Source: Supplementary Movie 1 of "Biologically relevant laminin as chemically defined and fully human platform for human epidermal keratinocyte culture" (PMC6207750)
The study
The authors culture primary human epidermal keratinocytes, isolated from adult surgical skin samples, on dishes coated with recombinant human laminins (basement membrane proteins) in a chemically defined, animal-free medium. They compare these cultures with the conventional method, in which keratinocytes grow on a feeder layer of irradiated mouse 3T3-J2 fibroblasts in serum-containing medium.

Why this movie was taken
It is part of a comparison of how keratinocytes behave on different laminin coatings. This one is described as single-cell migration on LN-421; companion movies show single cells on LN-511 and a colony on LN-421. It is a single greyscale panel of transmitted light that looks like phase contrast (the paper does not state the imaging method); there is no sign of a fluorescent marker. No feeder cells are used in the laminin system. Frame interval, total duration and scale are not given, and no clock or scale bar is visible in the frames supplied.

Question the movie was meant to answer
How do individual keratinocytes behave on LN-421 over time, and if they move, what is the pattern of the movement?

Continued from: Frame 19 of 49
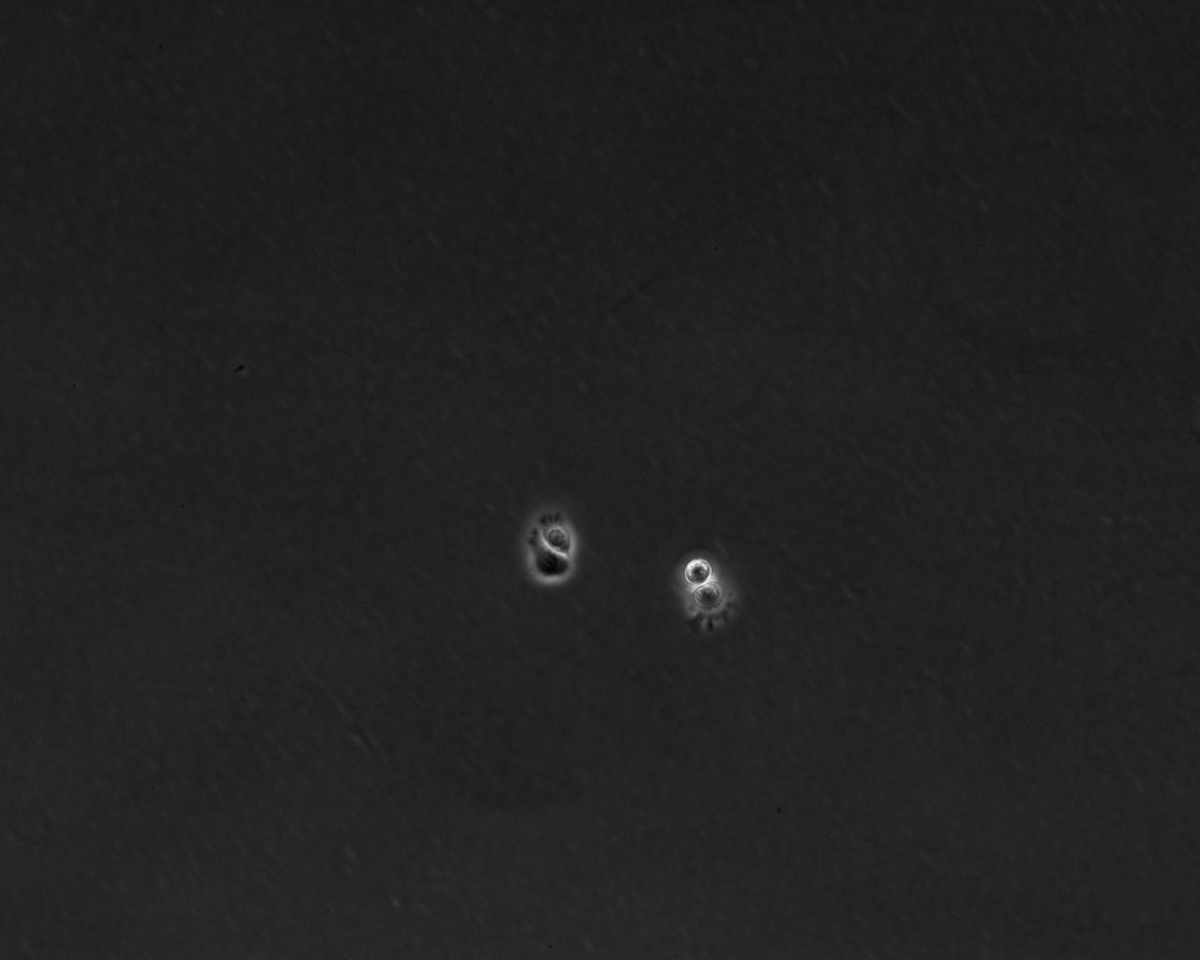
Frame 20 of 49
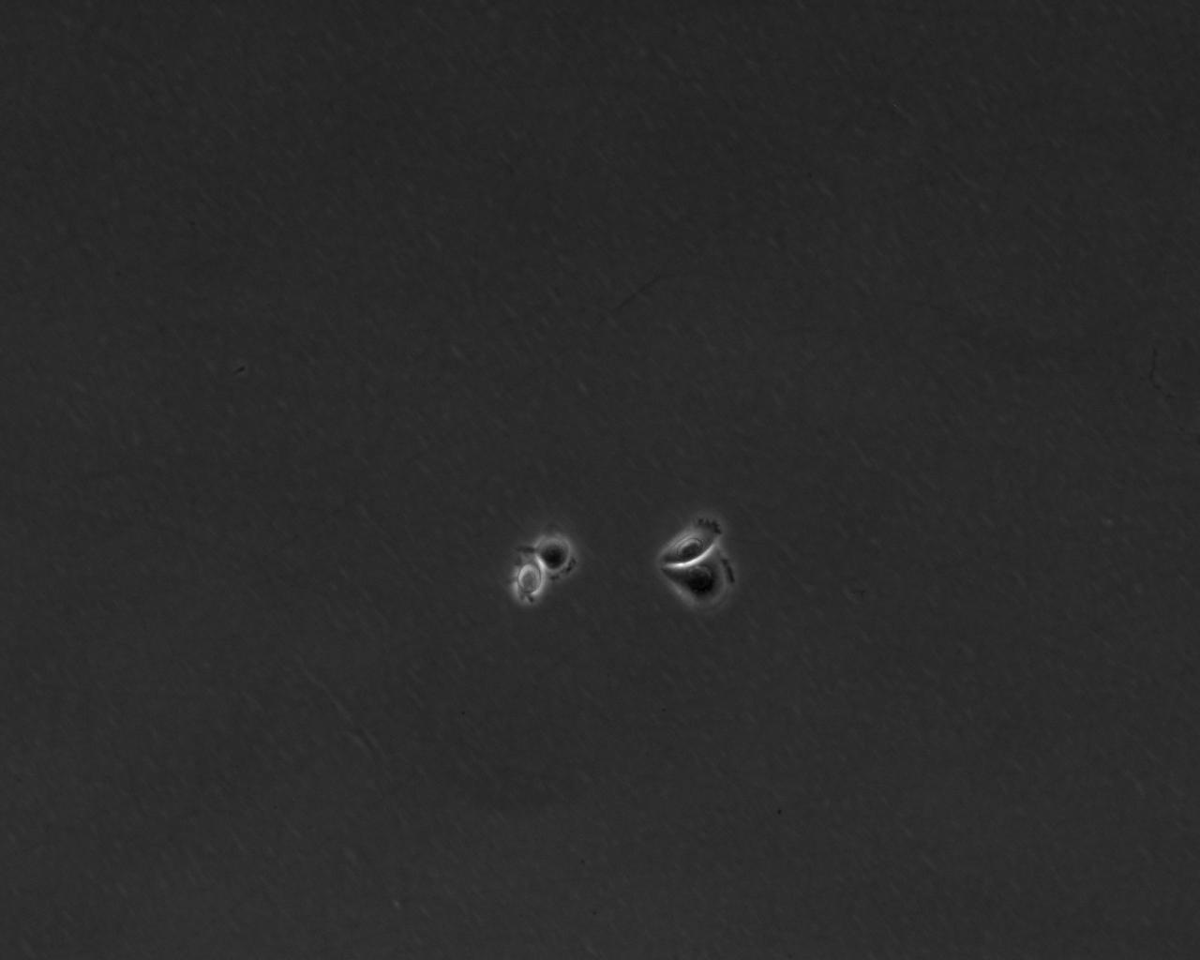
The new daughters have evened out their spreading within one frame interval: the phase-bright sphere has flattened to match its sister, and nuclear outlines are now visible in both. They press together along a long curved boundary and taper toward a shared point facing the older pair, while their ruffles lie mainly on the far side, one on each sister. Integrin adhesion and cortical relaxation after mitosis probably allow this flattening. The arrangement resembles a two-cell unit with a common front, but the bright boundary does not prove mature junctions. The earlier ragged fan has gone, and the bodies shift by less than a daughter diameter away from where it was, so it did not lead the pair.

The older sisters unfold from their compact pairing and reorient obliquely, with a shorter contact. One is round and dark between two flanking protrusions, while the other is a brighter oval with small protrusions on its outer side. Traction at these separate edges could rotate the pair, though which sister is which is uncertain.

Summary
Two isolated keratinocytes on LN-421 build probably actin-rich ruffles, lose them and rebuild them elsewhere, while staying nearly in place. Directed crawling needs one front to persist, grip through integrins and outlast its rivals, and here none did for long. Only frame numbers can be given, because the interval is unknown.

Both cells switched protrusion sites in frames 1-2. The smaller cell rounded from frame 3 and was two daughters by frame 5. These stayed in contact for about 36 frames, swivelling, stretching into a chain (frame 10) and folding into compact pairs (frames 11, 13). The larger cell repolarised repeatedly through frame 16, rounded at frame 17 and had divided by frame 19. Its daughters also kept reorienting in contact. The older sisters then divided almost together: one rounded at frame 41 and the other at frame 43, giving four cells at frame 44. At frame 45 one small progeny cell pushed a ragged front toward the other clone. At frame 46 the clones held three cells each instead of four and two, so that cell most likely crossed the gap. Adhesion, motility and division therefore alternate in the same lineages without feeders.

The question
Single keratinocytes on LN-421 are highly motile in shape but travel little. With background drift subtracted, the larger cell's centre moved on average about a seventh of a cell length per frame through frame 16, never strayed more than about a third of a length from its start, and ended about a tenth of a length away. The companion LN-511 movie shows what travel looks like: tracked single cells advance roughly one to one and a half body lengths per frame on nearly straight or gently curving paths. Net displacement is almost all of their path length, against about 5% for the LN-421 cell. Frame interval and scale are not stated for either movie, though mitotic cells look similar in size, so this is a comparison in cell lengths and frames, not speed.

The pattern is repeated reorientation in place. I cannot tell a continuous turn from random front switching, because contact axes swing by up to about a quarter turn between frames and sister identities are ambiguous. Confinement is not absolute, as the late crossing shows. The smaller cell was single only at the start, and two lineages in one field cannot establish a general effect of the isoform.

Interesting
Sisters stay together on LN-421, perhaps an early step toward a colony. In the one clearly followed LN-511 division, the sisters parted by the frame after cleavage and were about two cell lengths apart a frame later. Rotation has been described as the primary motion of paired human keratinocytes (title of a study cited in PMC6904747; the study itself was not read), so the swivelling here could be undersampled rotation. Nuclear labels with faster imaging would decide; E-cadherin blocking and a midbody marker would show what joins the sisters.

Fronts form easily but rarely last (larger cell, frames 1-16). Keratinocytes lacking Cdc42 also protrude from the trailing edge and change direction (PMC10881163), so weak rear polarity is one possible cause. Another is that cells that stay put deposit their own laminin-332, a matrix that holds keratinocytes firmly and suppresses migration (PMC3341393). I am confident of the switching, not the mechanism. Rac and Cdc42 biosensors, laminin-332 staining and blocking of α3β1 or α6β4 on both laminins would test this.

New sisters regain grip unequally (frames 7-8, 19), though the second pair evened out by frame 20. Adhesion components may be inherited unevenly, or this may be chance timing. Confidence is low with so few divisions; tagged paxillin imaging across many divisions, with fate tracking, would decide.

